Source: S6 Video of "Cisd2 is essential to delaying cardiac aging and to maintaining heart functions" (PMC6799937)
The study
The authors compare hearts and isolated adult heart muscle cells from wild-type mice, mice lacking Cisd2 (knockout) and mice carrying two additional copies of the Cisd2 gene (transgenic). Cisd2 is a small iron-sulfur protein of the endoplasmic/sarcoplasmic reticulum and the mitochondrial outer membrane. They examine heart structure, electrical and mechanical function, calcium handling and mitochondria.

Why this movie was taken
It is one of three matching movies (wild type, knockout, transgenic) used to illustrate contractility, measured as cell shortening during spontaneous beating. It shows a primary cardiomyocyte isolated from a 3-month-old male Cisd2 transgenic mouse. Single greyscale panel with black side bars; the cell is bright on a dark background. The text does not say which dye or imaging mode was used here, so do not assume that brightness reports calcium. No clock or scale bar is visible in the supplied frames; frame interval and scale are not stated, and many frames are repeats.

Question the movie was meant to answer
Does the isolated cell change length or shape on its own, by how much, and how regularly?

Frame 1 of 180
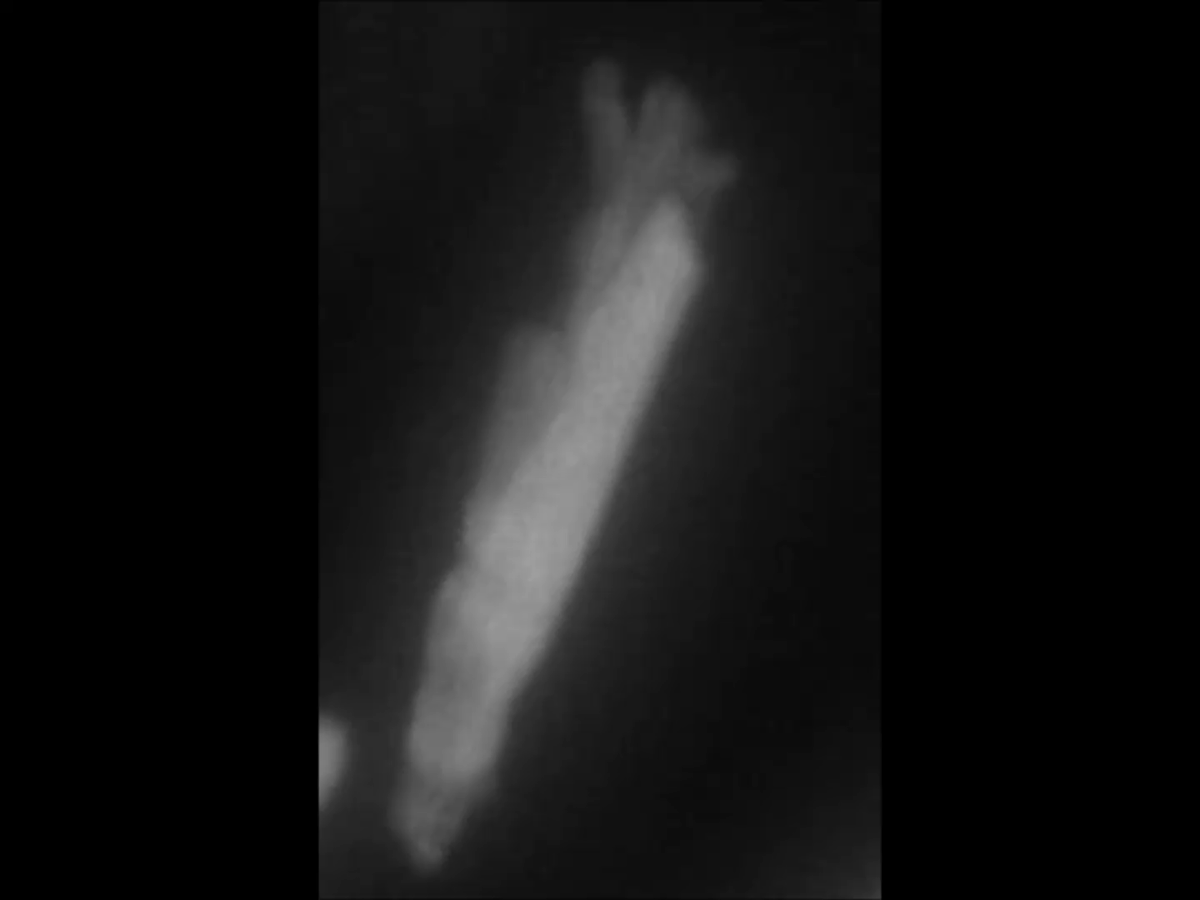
This is a single adult heart muscle cell, freed from its neighbours but still built to pull along its long axis. Such cells are packed with parallel myofibrils, chains of sarcomeres, with rows of mitochondria between them and sarcoplasmic reticulum wrapped around them. In a normal beat, depolarisation lets a little calcium in through L-type channels, ryanodine receptors release much more from the reticulum, and myosin pulls on actin. SERCA and the sodium-calcium exchanger then clear the calcium and the cell lengthens again. Cisd2 sits on the reticulum and the outer mitochondrial membrane, close to both calcium handling and ATP supply, so the movie asks how this cell, with extra Cisd2 copies, shortens without being paced.

The cell has kept the long rod form of a living myocyte and has not rounded up into the hypercontracted shape of calcium overload. Its stepped flank and forked, finger-like end are probably branches that once met neighbours at intercalated discs, although the fainter lobes could belong to a second cell lying against it or out of focus. It is probably at or near its resting length, but one frame cannot establish that, and sarcomere striations are not resolved. The later position of its ends will show whether it beats.

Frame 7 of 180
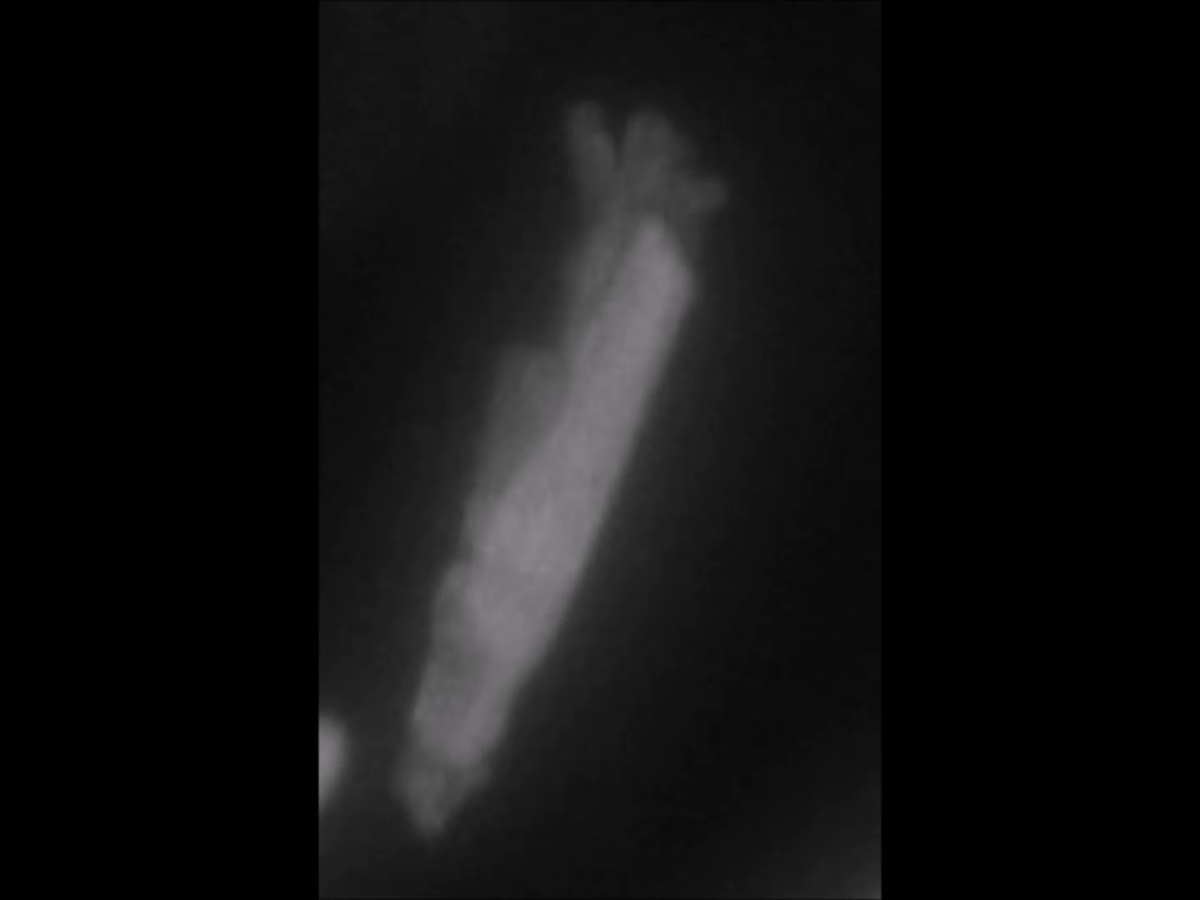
The cell is shortening: both ends have drawn toward its middle, and tip-to-tip length is about seven percent shorter than in the first frame. The neighbouring cell at the edge has stayed put, so this is active shortening rather than drift or a stage shift. The two sides of the flank notch shorten by similar fractions, so sarcomeres are probably pulling along much of the rod, as expected when reticulum calcium release is well synchronised; a calcium wave creeping along the cell could also shorten it, and two frames cannot separate these.

The forked lobes move inward with the main body, and the gap between their tips and the brighter body narrows. They are therefore probably contractile branches of this cell, although an attached second cell remains possible. The first frame was evidently nearer the relaxed length. The cell also dims by roughly 15 percent while the neighbour hardly changes, so its own signal falls, but without a known dye this says nothing firm about calcium. Re-lengthening would show this is a beat rather than sustained contracture.

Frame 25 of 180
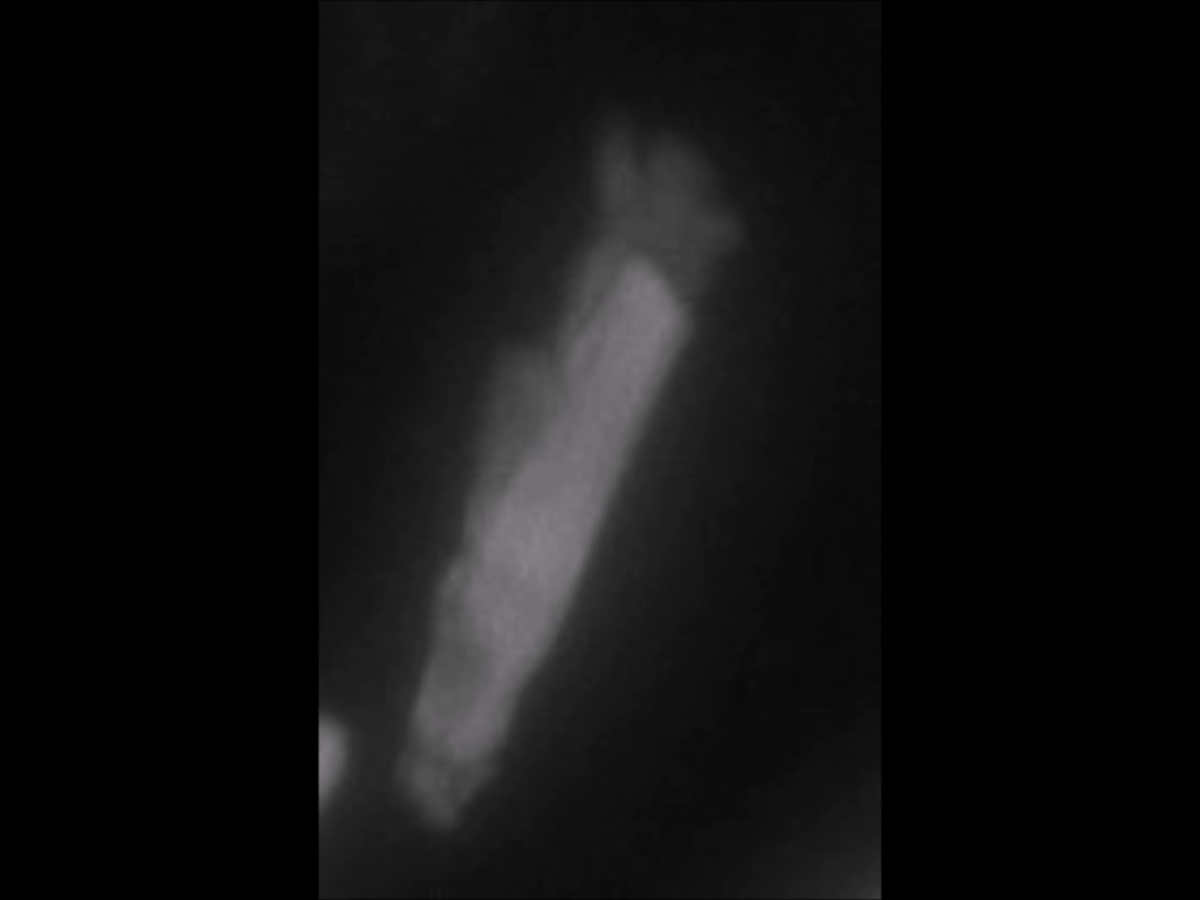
The cell first holds a steady, shorter length and then contracts from it. From frame 7 to frame 19 its rod stays within about one percent, well short of the first-frame length. This flat hold looks less like a twitch caught midway than a sustained state: either some cross-bridge tension persists, or the cell has settled at a shorter resting length. At frame 25 the main rod has pulled in and is about eight percent shorter, probably because a new calcium release has engaged myosin. Re-lengthening has not been seen yet, so a regular beat is still unproven.

The contraction is uneven. The rod between the flank notch and the lobes shortens by about an eighth, while the unforked half shortens by only a few percent and the notch hardly shifts. Sarcomeres on the lobe side therefore pull harder or earlier, perhaps because calcium release is stronger there or had not yet reached the other half.

The lobes follow the rod but less far, and the gap between them widens, which weakens my earlier case that they are branches of this cell. They also swing sideways and blur, probably through tilting out of focus or moving during the exposure.

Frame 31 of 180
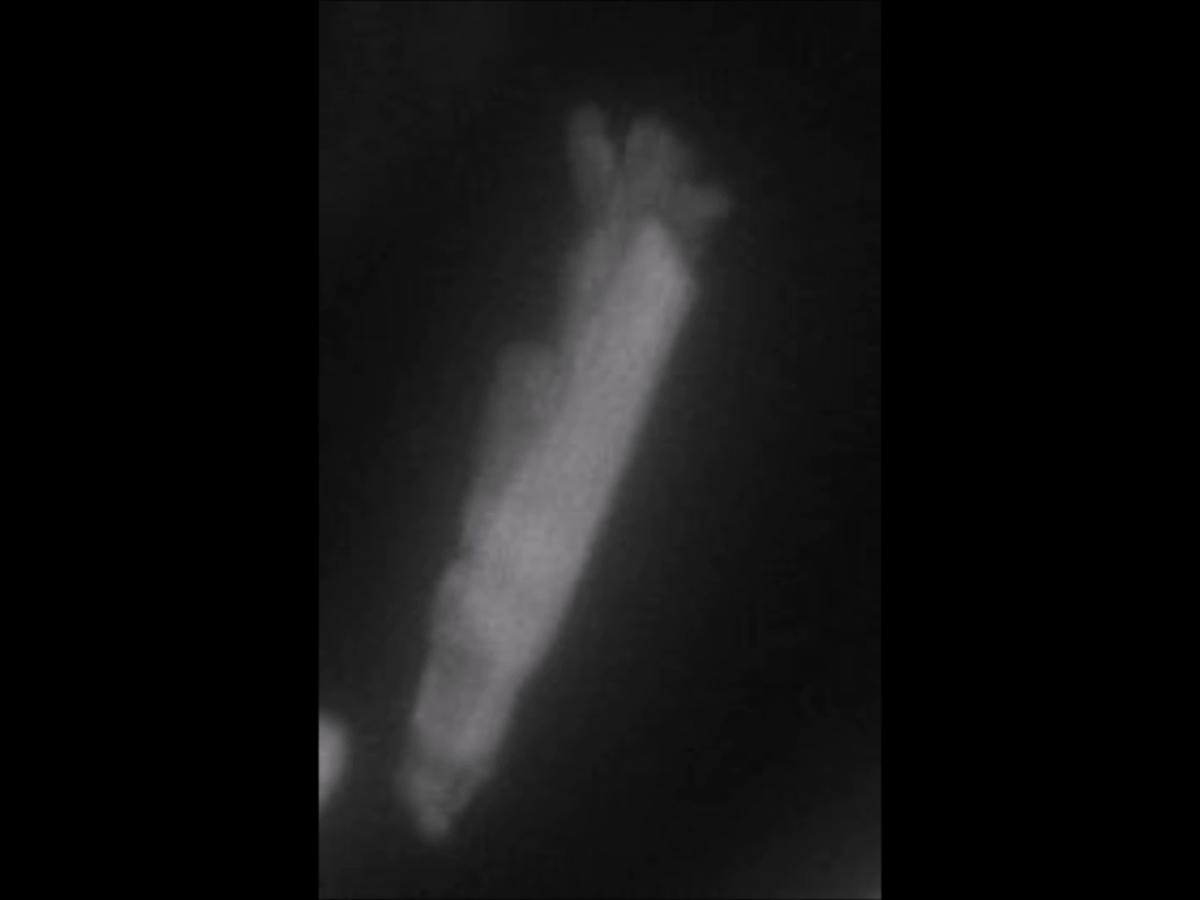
The cell is relaxing. The main rod has lengthened by about eight percent since frame 25, undoing that contraction and returning to its frame 7 length. This is the first large re-lengthening, so that shortening was a reversible twitch and not a contracture. Calcium is probably being taken back up by SERCA and exported by the exchanger, letting myosin release actin while compressed titin springs the sarcomeres back. The cell stops at the length it held before the twitch, still short of its first-frame length, so either some tension persists or this is now its resting length.

Nearly all the gain lies between the flank notch and the lobes, the stretch that had shortened; the unforked half and its tip move little and the neighbouring cell stays still. This twitch was therefore mainly a contraction of the lobe-side half. A firmly anchored unforked end would not explain it, because even shortening would have changed both halves.

The lobes swing back and sharpen, but move less than the rod, so the gap closes. They are mechanically coupled to it, though perhaps only passively carried. One contraction-relaxation cycle does not yet establish a regular rhythm.

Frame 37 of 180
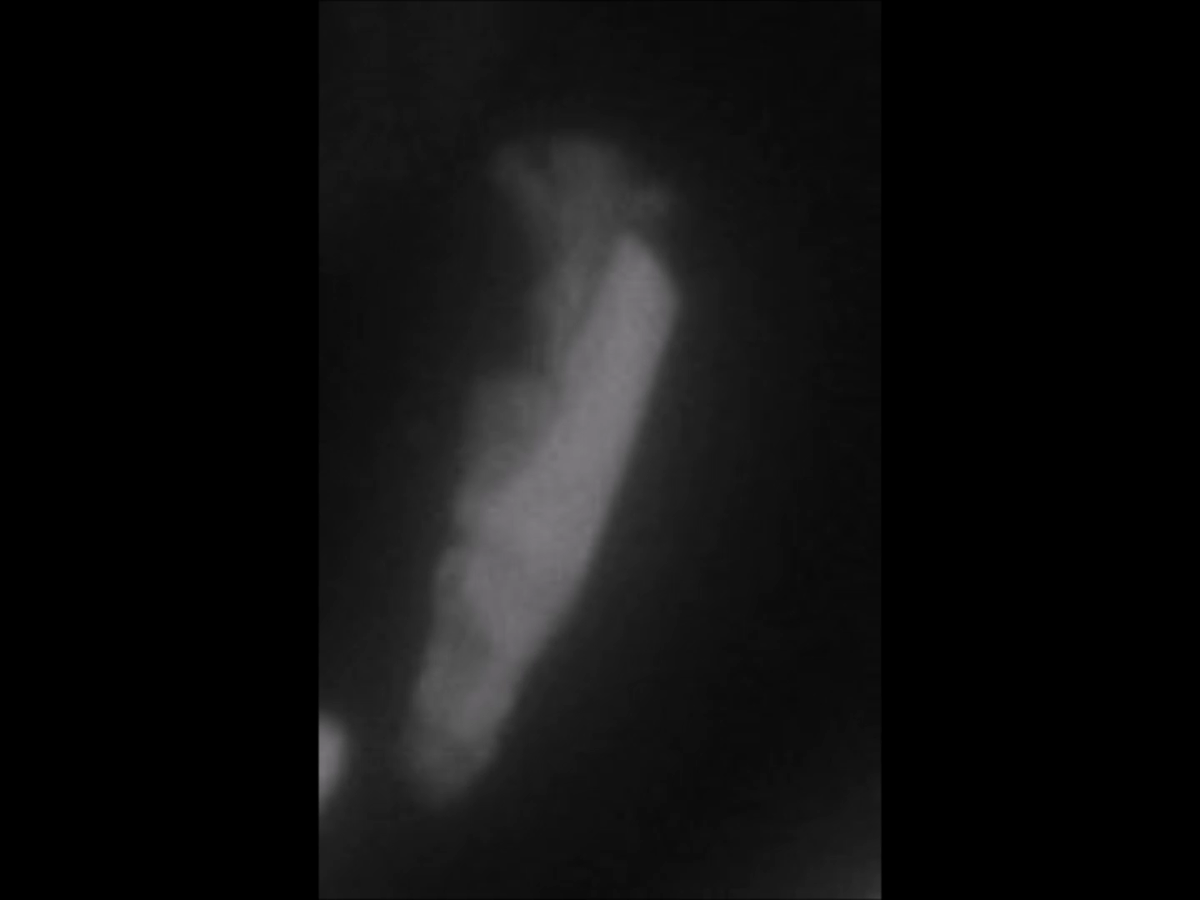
The cell contracts again, so the relaxation at frame 31 was followed by another beat. Its rod is about nine percent shorter, close to its frame 25 length, while the neighbouring cell stays still. Two shortenings of similar size, separated by re-lengthening, favour repeated twitches. The reticulum has probably refilled enough to release calcium again, although whether a spontaneous action potential or a calcium wave triggers the release cannot be told here. Timing is too sparsely sampled to call the rhythm regular.

This time both halves pull. The part between the flank notch and the lobes shortens by about a tenth and the unforked half by roughly seven percent, so calcium has probably reached most of the rod, unlike at frame 25. The unforked tip also blurs, making its exact end uncertain. The flank bulges, as expected when a cell of nearly constant volume shortens.

The lobes swing sideways and blur as at frame 25, further than the rod's own tip moves. The contraction probably bends or tilts them, but this cannot show whether they contract themselves.

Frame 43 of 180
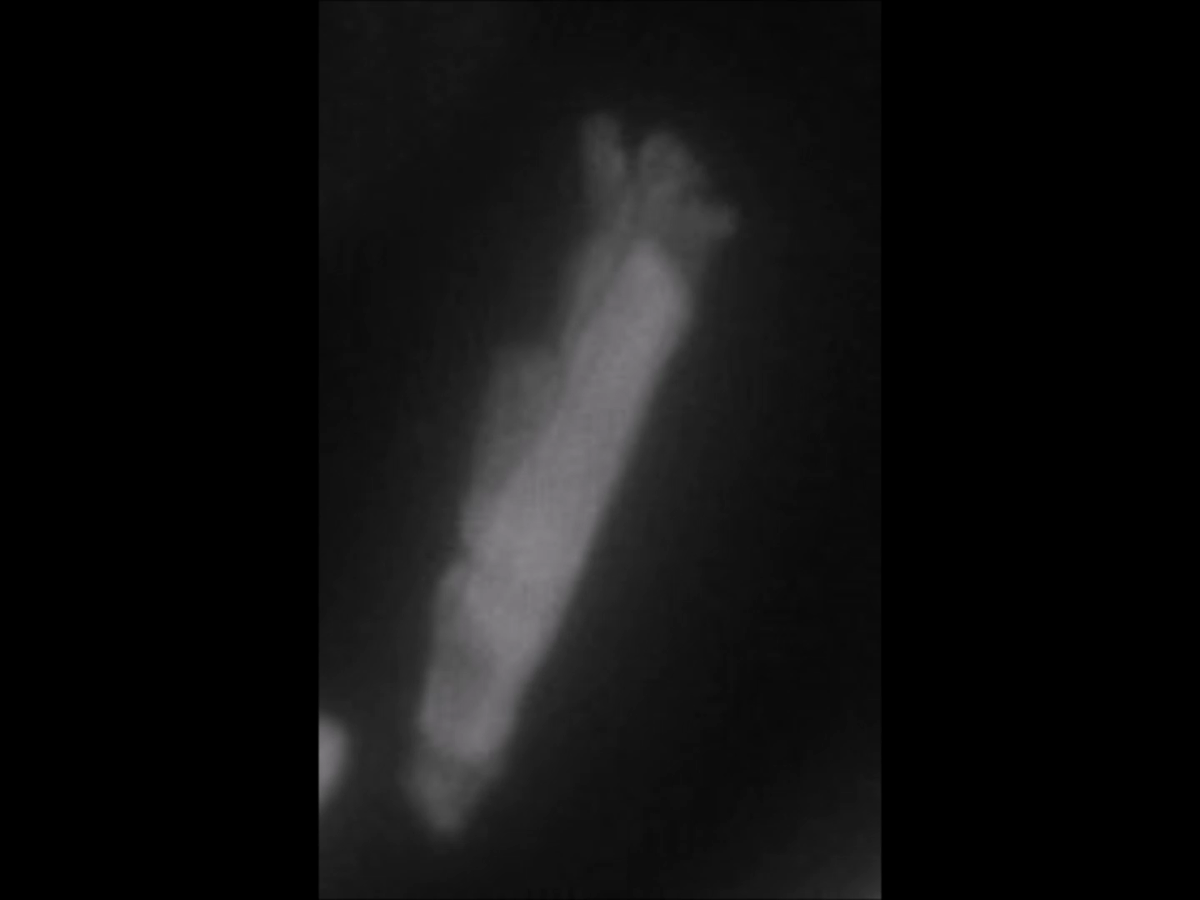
The cell is relaxing again, which makes this its second visible twitch-and-release cycle. The main rod is about six percent longer than at frame 37, so it has recovered only part of the last shortening. Calcium has probably fallen enough, through SERCA uptake and exchanger export, for many cross-bridges to detach. The frame may simply catch relaxation partway.

Both halves lengthen by about six percent, as both had contracted. The unforked tip sharpens and travels farthest, while the rod's other tip moves mainly sideways, so the flank notch is carried toward the unforked end. The rod's kinked flank also straightens, so contraction bends the cell as well as shortening it, probably through uneven pull or drag along its sides.

The lobes swing back and refocus, and the faint flank step advances farther than the rod's nearby tip. Together they behave like a layer at another depth, either part of this cell or an attached neighbour. Two cycles support repeated beating, but sparse, repeated frames cannot establish its regularity.

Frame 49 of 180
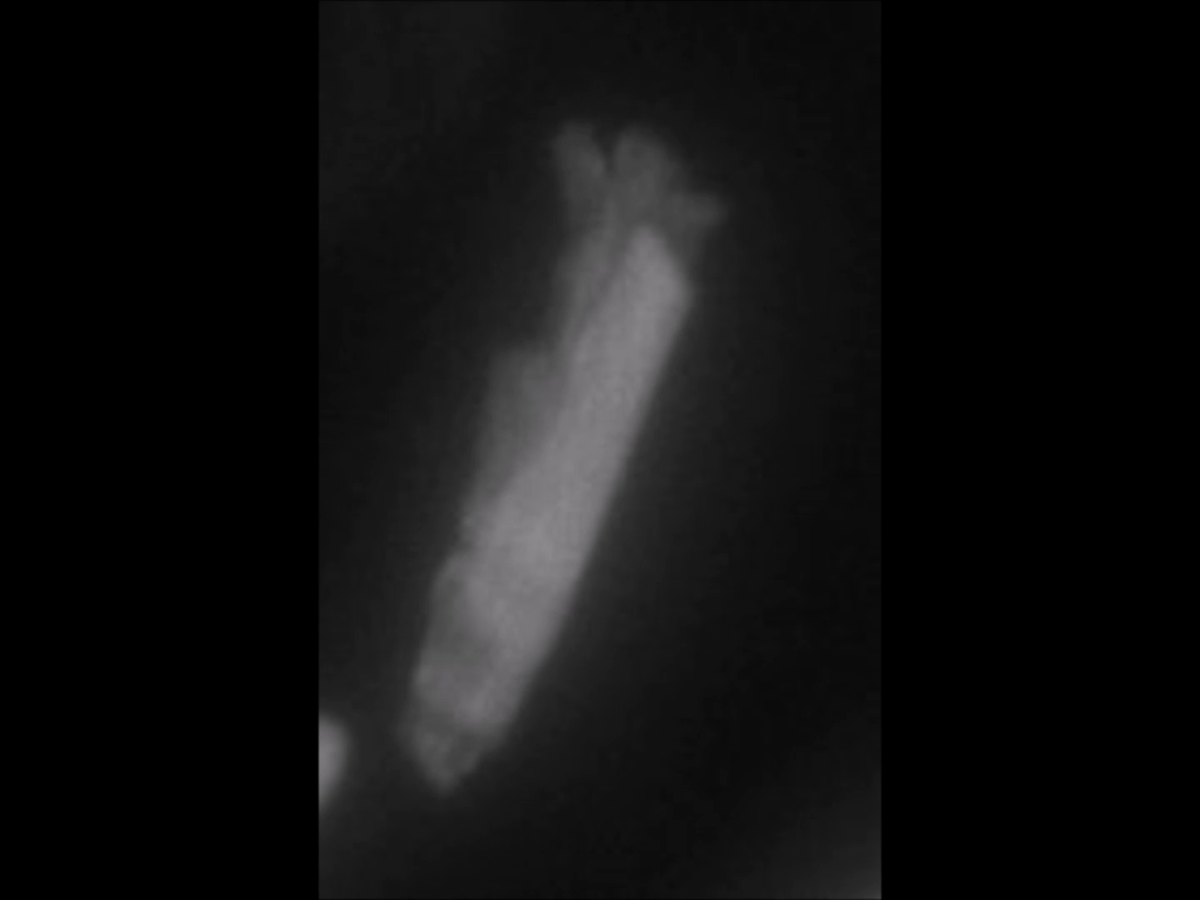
The cell is contracting again, its third shortening from a relengthened or partly relengthened state. The main rod is about four percent shorter than at frame 43, back near its frame 37 length, and the neighbouring cell has not moved.

The unforked half does nearly all the shortening and loses almost a tenth of its length. Its tip pulls in toward the flank notch, while the distance from the notch to the rod's other tip hardly changes. That half also widens, as expected when sarcomeres shorten at constant volume, so tilting alone is an unlikely explanation. Calcium release may be stronger or earlier there, perhaps as a wave, or the other half may be more loaded or caught at a different phase. The rod's tip near the lobes even shifts slightly outward, so the cell also slides as it shortens.

The lobes barely move and keep their fork, unlike in the two previous contractions, so their swing goes with contraction of the nearby half or of the lobes themselves and not with every beat. Contractions at frames 25, 37 and 49, with relaxation between, suggest a rhythm, but sampling this sparse could miss beats.

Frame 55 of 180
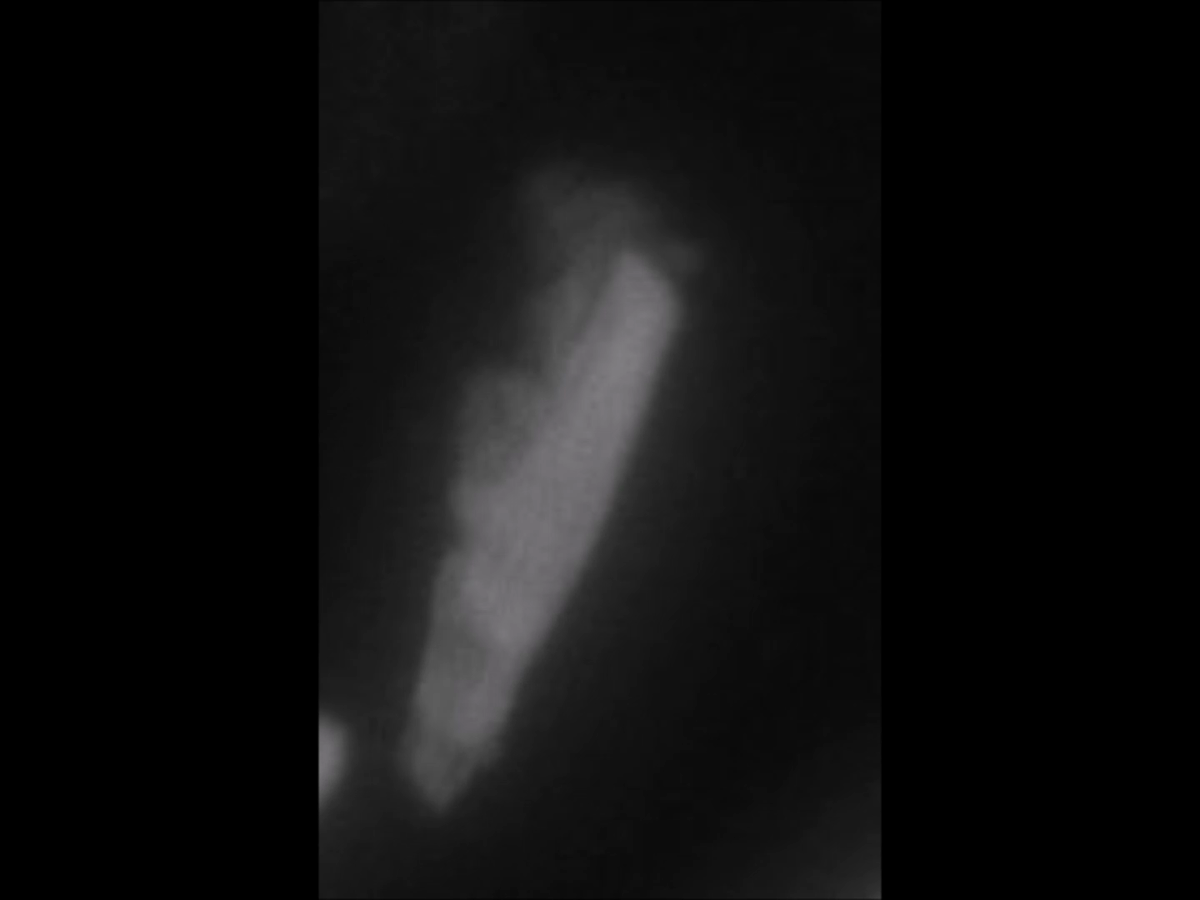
The cell has moved its contraction from one half to the other rather than simply relaxing. The main rod's length changes by only about two percent. Its unforked tip moves outward and that half narrows as it lengthens by roughly seven percent, while the stretch between the flank notch and the lobes shortens by nearly a tenth and the middle widens. The notch stays nearly in place, so sliding of the whole cell cannot be the full explanation.

The two halves are therefore out of phase: one is releasing while the other pulls and may stretch it. This strengthens the case for a calcium wave travelling along the cell, or for release and reuptake differing between regions, over one uniform, action-potential-driven twitch. Bending or tilt could add to it, and without a calcium signal this stays a guess.

The lobes move inward, swing sideways and blur, losing the fork they kept at frame 49. They thus move with contraction of the half next to them. Tip-to-tip length alone would miss this activity, so my beat count is uncertain.

